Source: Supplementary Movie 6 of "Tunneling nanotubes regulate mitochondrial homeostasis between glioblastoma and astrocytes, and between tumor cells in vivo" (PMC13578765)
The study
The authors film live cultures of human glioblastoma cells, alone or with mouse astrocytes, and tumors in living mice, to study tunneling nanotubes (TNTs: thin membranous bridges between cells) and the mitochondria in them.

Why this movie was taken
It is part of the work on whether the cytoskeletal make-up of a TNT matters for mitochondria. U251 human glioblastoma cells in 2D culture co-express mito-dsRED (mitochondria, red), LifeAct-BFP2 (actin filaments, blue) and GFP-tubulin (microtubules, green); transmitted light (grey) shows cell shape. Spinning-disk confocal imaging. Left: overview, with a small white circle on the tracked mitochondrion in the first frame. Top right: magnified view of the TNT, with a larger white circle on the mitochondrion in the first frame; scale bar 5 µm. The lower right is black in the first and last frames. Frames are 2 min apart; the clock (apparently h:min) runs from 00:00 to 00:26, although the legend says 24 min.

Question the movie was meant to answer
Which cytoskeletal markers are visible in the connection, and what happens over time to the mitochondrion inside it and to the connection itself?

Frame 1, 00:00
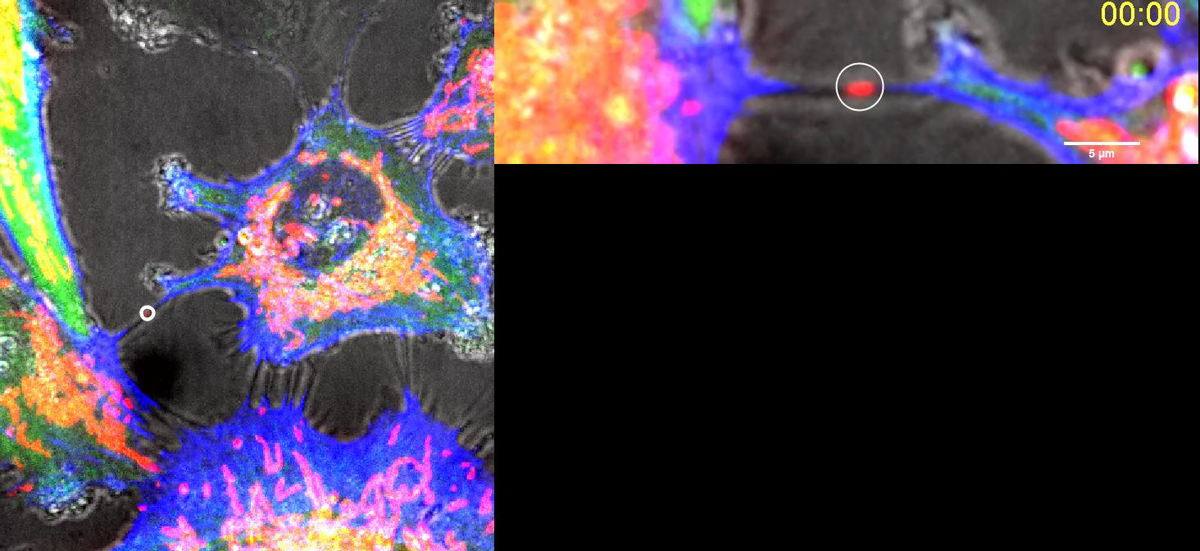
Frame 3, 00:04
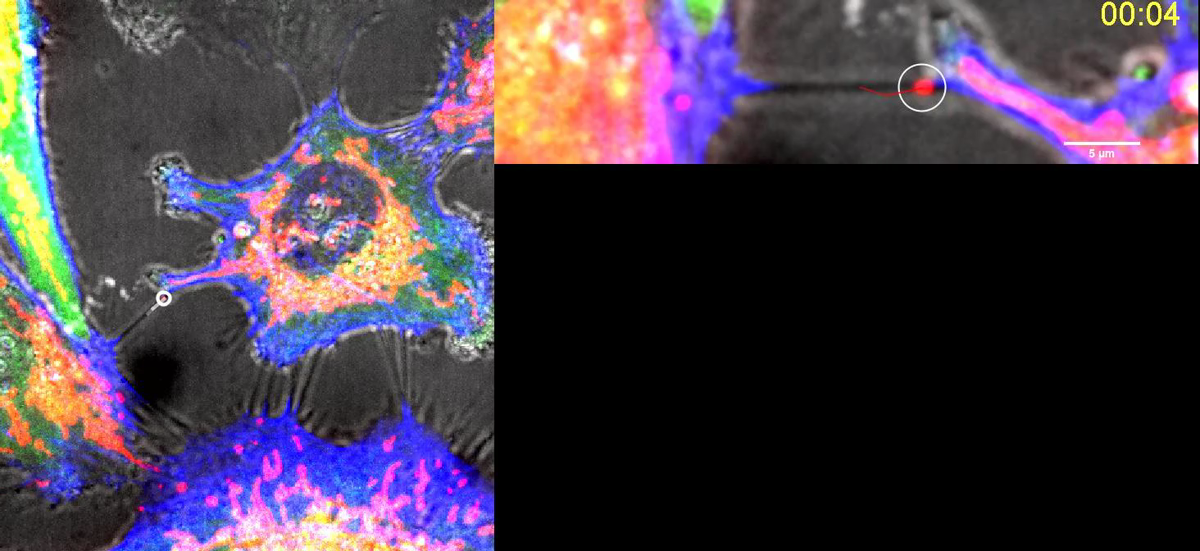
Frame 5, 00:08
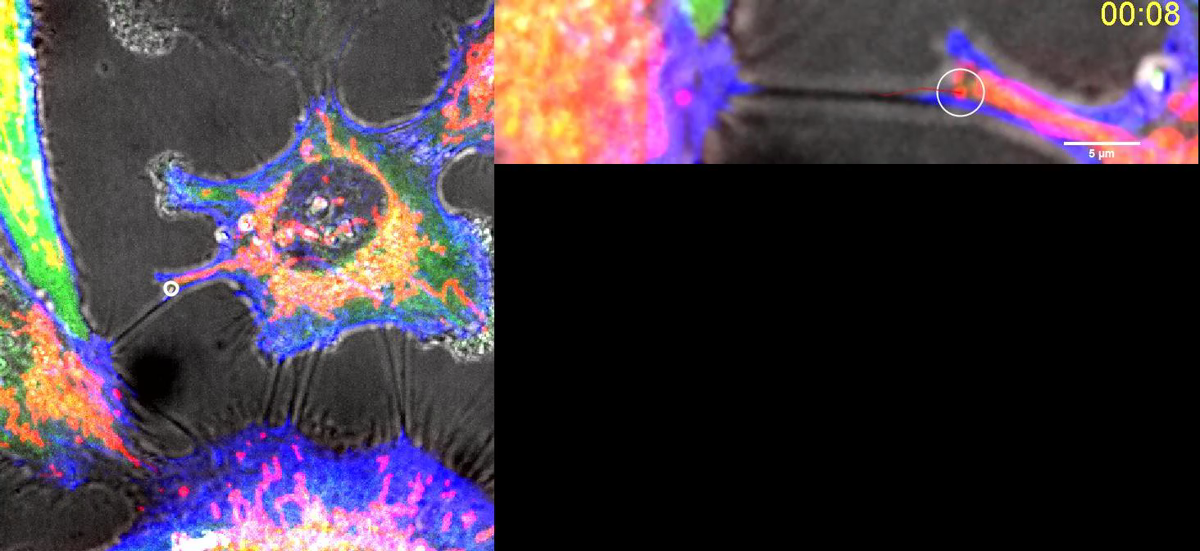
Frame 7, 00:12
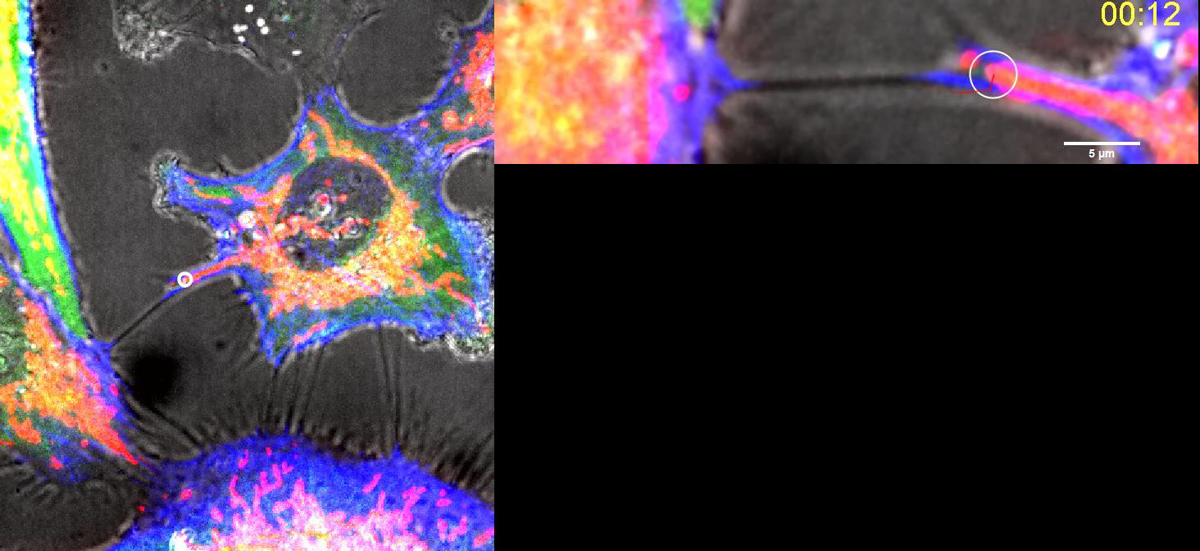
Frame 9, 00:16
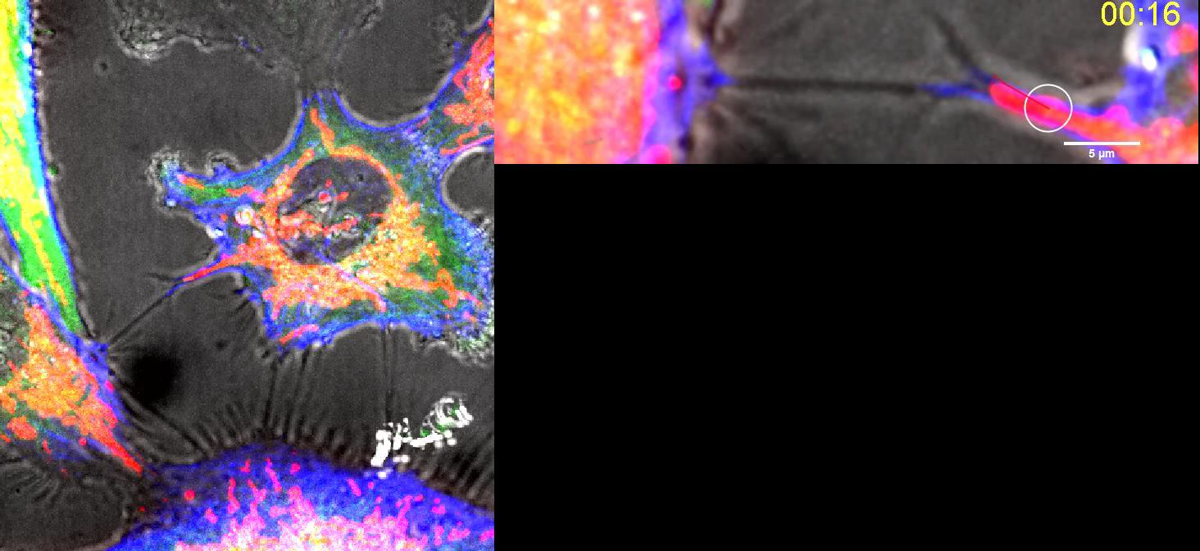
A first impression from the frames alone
The neighbour's mitochondrion reaches out about 7 µm, meets the incoming organelle and becomes indistinguishable from it. Seen: an elongated mitochondrion advances into the protrusion while the small one approaches through the bridge. The outlines touch at 00:06, separate at 00:08 and merge by 00:10; afterwards the common mass withdraws. Established: tethering can precede mitochondrial fusion, and fusion needs mitofusins and OPA1. Inference: recipient mitochondria could meet and capture delivered ones at the entrance, which would make uptake an active step of the recipient. Chance overlap in a narrow protrusion is equally possible with one shared label.

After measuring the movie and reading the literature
Receiving cell's mitochondrion meets the arriving one
In one filmed event, as a small mitochondrion arrives over a thin bridge between two tumor cells, a long mitochondrion of the receiving cell stretches out about 7 µm, overlaps with it and withdraws, but mitochondria also fill another arm of that cell where nothing is arriving, so active capture is not shown.

The deciding tests (two mitochondrial colours, content mixing, counts of outreach with and without cargo) cannot be run on this movie, so capture and fusion are both untested. This is one event in one cell.

Two tumor cells are joined by a thin bridge showing actin label only near its ends. A small mitochondrion crosses towards a forked arm of the neighbour.

The outreach is real. The neighbour's mitochondrial tip moves 7.5 µm in 4 min, mostly between 00:02 and 00:04, and the overview panel shows the same advance. The arriving organelle covers about 4 µm meanwhile. They abut at 00:06.

The merge is less clean than the reader wrote. At 00:06 the two are separable at 14 of 21 threshold settings, at 00:08 at 17, and at 00:10 one mass is found at 13. At 00:12 a separate round punctum, as large as the arrival had been, lies on the upper fork arm at all 21, while the authors' circle marks the filament tip. It may be the arrival re-emerging or a pinched-off recipient tip. From 00:14 one mass remains and withdraws as the arm thins. Both cells carry one red label, much of it saturated; the authors concede that limit to a reviewer.

Was it a response to cargo? One other arm of the cell, with no visible bridge or approaching mitochondrion, also fills: red signal rises from 130 to 282 pixels between 00:10 and 00:14 and an 8 µm filament lies along a microtubule bundle. The bridge-facing arm held tubulin before its mitochondrion entered, outreach began with cargo 9-13 µm away, and it ran to the upper fork arm. None of 5 other movies, viewed as sampled frames, clearly shows comparable outreach. Against this reading, the bridge-side advance came first and faster, the other arm filled 8-10 min later and kept its filament, and in Movie 7 a short tubule touches cargo inside the cell.

The simplest account (inference) is routine extension along microtubules, as in KIF5B-driven dynamic tubulation (PMC7478960), coinciding with an arrival. Contact then separation is also known within cells (PMC3359327).

The paper already claims that transferred mitochondria fuse with the recipient network. I found no outreach in the passages read; its main figures and Supplementary Information were not available, and Supplementary Fig. 3C in the review file shows another event. Six searches found no direct precedent. What is left as new is one suggestive encounter at a nanotube mouth.

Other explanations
Why the outreach occurred: 1. Cargo-directed outreach and capture, about 8%. For: timing, meeting at the entrance, joint retreat, a short tubule touching cargo in Movie 7. Against: one arm without cargo also fills; start at 9-13 µm; 0 of 5 other movies show comparable outreach; retreat coincides with thinning of the arm. 2. Shared cell-wide or protrusion-wide change (for example contraction or focus shift during filming), about 15%: the arm's ruffling end collapses and blue is lost over the film. 3. Drift or inset realignment only, under 5%: the overview shows the advance too. 4. The elongated organelle is already donor-derived, about 2%: one label cannot exclude it, but it is continuous with the perinuclear mass. What the contact was: a. true matrix fusion, about 45% (for: one component at 21 of 21 settings from 00:14; against: separate punctum at 00:12, no mixing test); b. transient contact, or the arrival re-emerging at 00:12 and later lost or joined, about 30% (similar punctum size fits, a pinched-off recipient tip fits too); c. overlap in projection or focus only, about 25%.

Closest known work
Nearest opened: PMC7478960 (passages), KIF5B-driven dynamic tubulation: thin tubules rapidly extended and retracted along microtubules, then fusing. Same: extension, contact, retraction. Differs: one cell, no intercellular cargo. Left as new: only the place and timing, a single encounter at the mouth of a nanotube. PMC13578765 (source, passages and sections): same fusion conclusion, no outreach in what I read. PMC3359327 (opened, passages): fusion followed by fission ('kiss and run') among patterns in HeLa and MEF; not between cells. PMC5362504 (opened, passages): two-colour co-localisation after TNT transfer, 'implying' fusion; no entry dynamics. PMC11269791 (opened, passages): two-colour integration of added stem-cell mitochondria in Müller glia; no outreach. PMC5833423 (abstract only): mitochondria on microtubules in membrane nanotubes. Six searches returned no paper, by title or abstract opening, on a recipient mitochondrion extending to meet bridge cargo.

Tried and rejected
Inset-crop artefact: rejected, overview shows the same advance. Duplicate frames: none. Threshold artefact for contact: 21 settings tested; two objects at 00:04 and at least two at 00:12 hold at all, one at 00:14-00:16 at all; 00:06-00:10 are threshold dependent. Brightness conservation as a fusion test: not attempted, red is saturated. Movie 11 late elongated mitochondria in the stump were considered as outreach without cargo but not used as a control: their cell of origin was not traced and cargo was still circled at 00:48. First imaging script failed on a missing module. The overview-to-inset fit gave scale 2.69 with residuals up to 13 px, so overview lengths are approximate.

